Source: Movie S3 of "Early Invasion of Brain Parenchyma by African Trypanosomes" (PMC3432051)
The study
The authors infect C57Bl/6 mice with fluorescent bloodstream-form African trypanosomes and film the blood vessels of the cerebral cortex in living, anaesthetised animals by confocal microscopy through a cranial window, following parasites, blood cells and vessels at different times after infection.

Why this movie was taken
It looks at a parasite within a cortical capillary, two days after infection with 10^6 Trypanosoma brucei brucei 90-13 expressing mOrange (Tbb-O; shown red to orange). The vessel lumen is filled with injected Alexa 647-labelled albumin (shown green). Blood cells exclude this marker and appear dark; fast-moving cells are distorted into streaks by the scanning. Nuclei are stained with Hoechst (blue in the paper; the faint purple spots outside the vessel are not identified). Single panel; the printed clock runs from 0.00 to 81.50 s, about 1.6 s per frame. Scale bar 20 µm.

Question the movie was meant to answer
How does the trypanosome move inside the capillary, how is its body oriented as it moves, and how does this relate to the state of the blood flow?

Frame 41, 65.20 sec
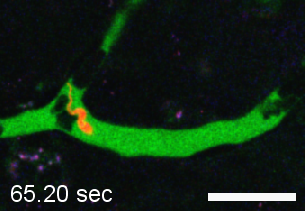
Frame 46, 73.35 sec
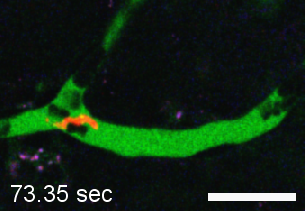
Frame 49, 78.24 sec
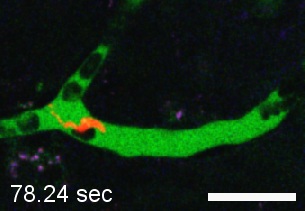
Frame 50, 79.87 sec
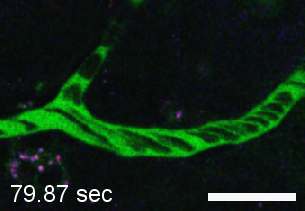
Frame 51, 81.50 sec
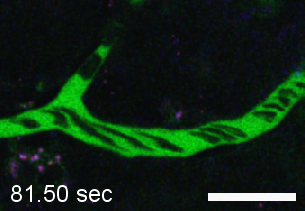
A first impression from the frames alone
Two long-standing plugs yield in sequence within about 3 s, switching flow from one outlet to the other. Frames: the side-branch column is almost fixed from 4.89 to 76.61 s and the far end of the limb is dark from the start. By 78.24 s the column has jumped about 10 µm while the far end is unchanged. By 79.87 s the branch has stopped again and the far end is open, in the same focal plane and at ordinary capillary width, so the dark stretch was a real plug and not the vessel leaving focus. Inference: after more than 70 s of stability, independent release within 3 s is unlikely. A rise in upstream pressure, or re-jamming of the branch that redirects pressure onto the limb plug, could link the two.

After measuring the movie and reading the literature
Two jammed brain-capillary branches give way seconds apart
In one film, at one fork of a brain capillary in an infected mouse, a jam of blood cells in one arm slid 10 µm and stuck again, and within about three seconds the blocked other arm opened; whether one caused the other, or both answered to a pressure change upstream, cannot be told.

The cause is untested: the feeding vessel is out of view and there is one event (1 slip, 1 opening, 1 fork, 1 movie).

A capillary enters from the left and forks into a side branch and the wider limb holding the parasite. At the start the limb is already blocked at its far end while red cells pass through the branch. At 4.89 s a wall-to-wall column of dark cells, probably leukocytes, lodges in the branch and flow nearly stops.

The late sequence is real. Between 76.61 and 78.24 s the branch column advances 10.3 µm and stops; it is at the same place in all three remaining frames. The limb is shut at 78.24 s and open with fast red cells at 79.87 s, in the same plane. Drift is at most 0.2 px. The gap is 0 to about 3.3 s. Over the clip the perfused outlet swapped.

The long stability was overstated. The limb's cells packed slowly, at 0.33 µm/s falling to about zero by frame 34, and the branch crept faster in its last seconds, from 0.01 to about 0.1-0.17 µm/s, as did the next inlet cell. The branch was yielding before it jumped.

Are the two linked? Measurements went against each simple version. Branch jamming at frame 4 did not quicken the limb's creep, and the limb then held for over 70 s, so redirected pressure alone is not sufficient. During the faster branch creep the limb front did not advance and limb width stayed constant, although a 5% widening would have been seen, so a gradual common pressure rise has no support. An abrupt rise at frames 48-49 remains possible and is my narrow favourite (0.35), chiefly because stalls are known to clear around arteriolar dilations. The jump in inlet movement does not help, since it must accompany the slip. Coincidence is close behind (0.30): random timing gives such a short gap about 6% of the time, before allowing for selection after the fact. The parasite's flagellum working among the junction cells is a third possibility.

In 0 of 5 other movies does a jam give way; the only comparable fork, S7, stays blocked for 80 s. Fig. 3 ends at 65.20 s, and the text passages read report a temporary leukocyte-mediated interruption without describing its end; Fig. 6 shows a persistent block. Clearing of capillary stalls is well known and flow redistribution is discussed. Ordered release of sister jams was not found in a limited search, but one event cannot establish it.

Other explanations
1. Local or downstream release at the limb jam, coincidental with the branch slip: 0.30. For: the branch was yielding alone beforehand; the limb beyond the plug is out of sight. Against: timing. If one slip and one opening fell at random in the clip, a gap of one frame interval or less would occur about 6% of the time; this is optimistic, because the pair was picked after the fact and the clip ends two frames later.
2. Branch re-jamming redirects pressure to the limb: 0.15. For: the branch already stood at its final place in frame 49 while the limb was shut. Against: when the flowing branch first jammed at frame 4, limb creep did not quicken (0.33 before, 0.23 in frames 4-8, 0.19 in 5-10 µm/s) and the limb held for over 70 s. A brief surge remains possible.
3. The trypanosome loosens the junction cells: 0.12. For: from frame 36 its flagellar end reaches among them and into the branch mouth (39-41, 45) and a dark cell is displaced to the lower wall (44-49), as creep speeds up. Against: the plug lies deeper in the branch; 1 parasite, 1 event; it does not explain the limb.
4. Focus shift, drift or splice: below 0.05 (drift at most 0.2 px; static spots and vessel widths unchanged; clock regular).
5. Something else, or a mixture: the remainder.

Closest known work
Nearest: PMC10495839 (opened by passages): spontaneous brain capillary stalls, most under 8 s, fewer around arteriolar dilations, attributed to pressure clearing them. Same: spontaneous clearing. Differs: average over many capillaries, not infected; passages read give no order of release between sister branches.
PMC9204343 (opened by passages): neural activity promotes clearing of bead-plugged capillaries; says one obstruction can disturb adjacent flow. Differs: beads, slow.
PMC12340613 (opened by passages): some other capillaries gain or lose flux during a stall; redistribution suggested. Differs: no linked release.
PMC7220926 (opened by passages): a neutrophil raises resistance in one branch and biases the next to the other. Differs: migrating cells, not jam release.
PMC8395146 and PMC13681361, opened by passages: leukocyte plugging and reversible stalls; no release sequence in what was read.
PMC9803713 (opened): clogging in parallel channels; passages returned did not address coupled release.
Left as new: one filmed outlet swap at a fork, with branch creep quickening before the slip.

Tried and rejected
First kymograph used wrong path coordinates; redone in a check. Trailing-edge creep slopes after frame 30 had residuals of 1.2-1.7 µm from tracker jumps and were not used. Round-cell centroids were too fragmented. Inlet frame difference (13.5 to 34.6) was first taken as support for upstream pressure and is withdrawn: it must follow the branch slip. Limb width as a pressure gauge found no change, with a 5% positive control detected. Row timing could not be recovered.

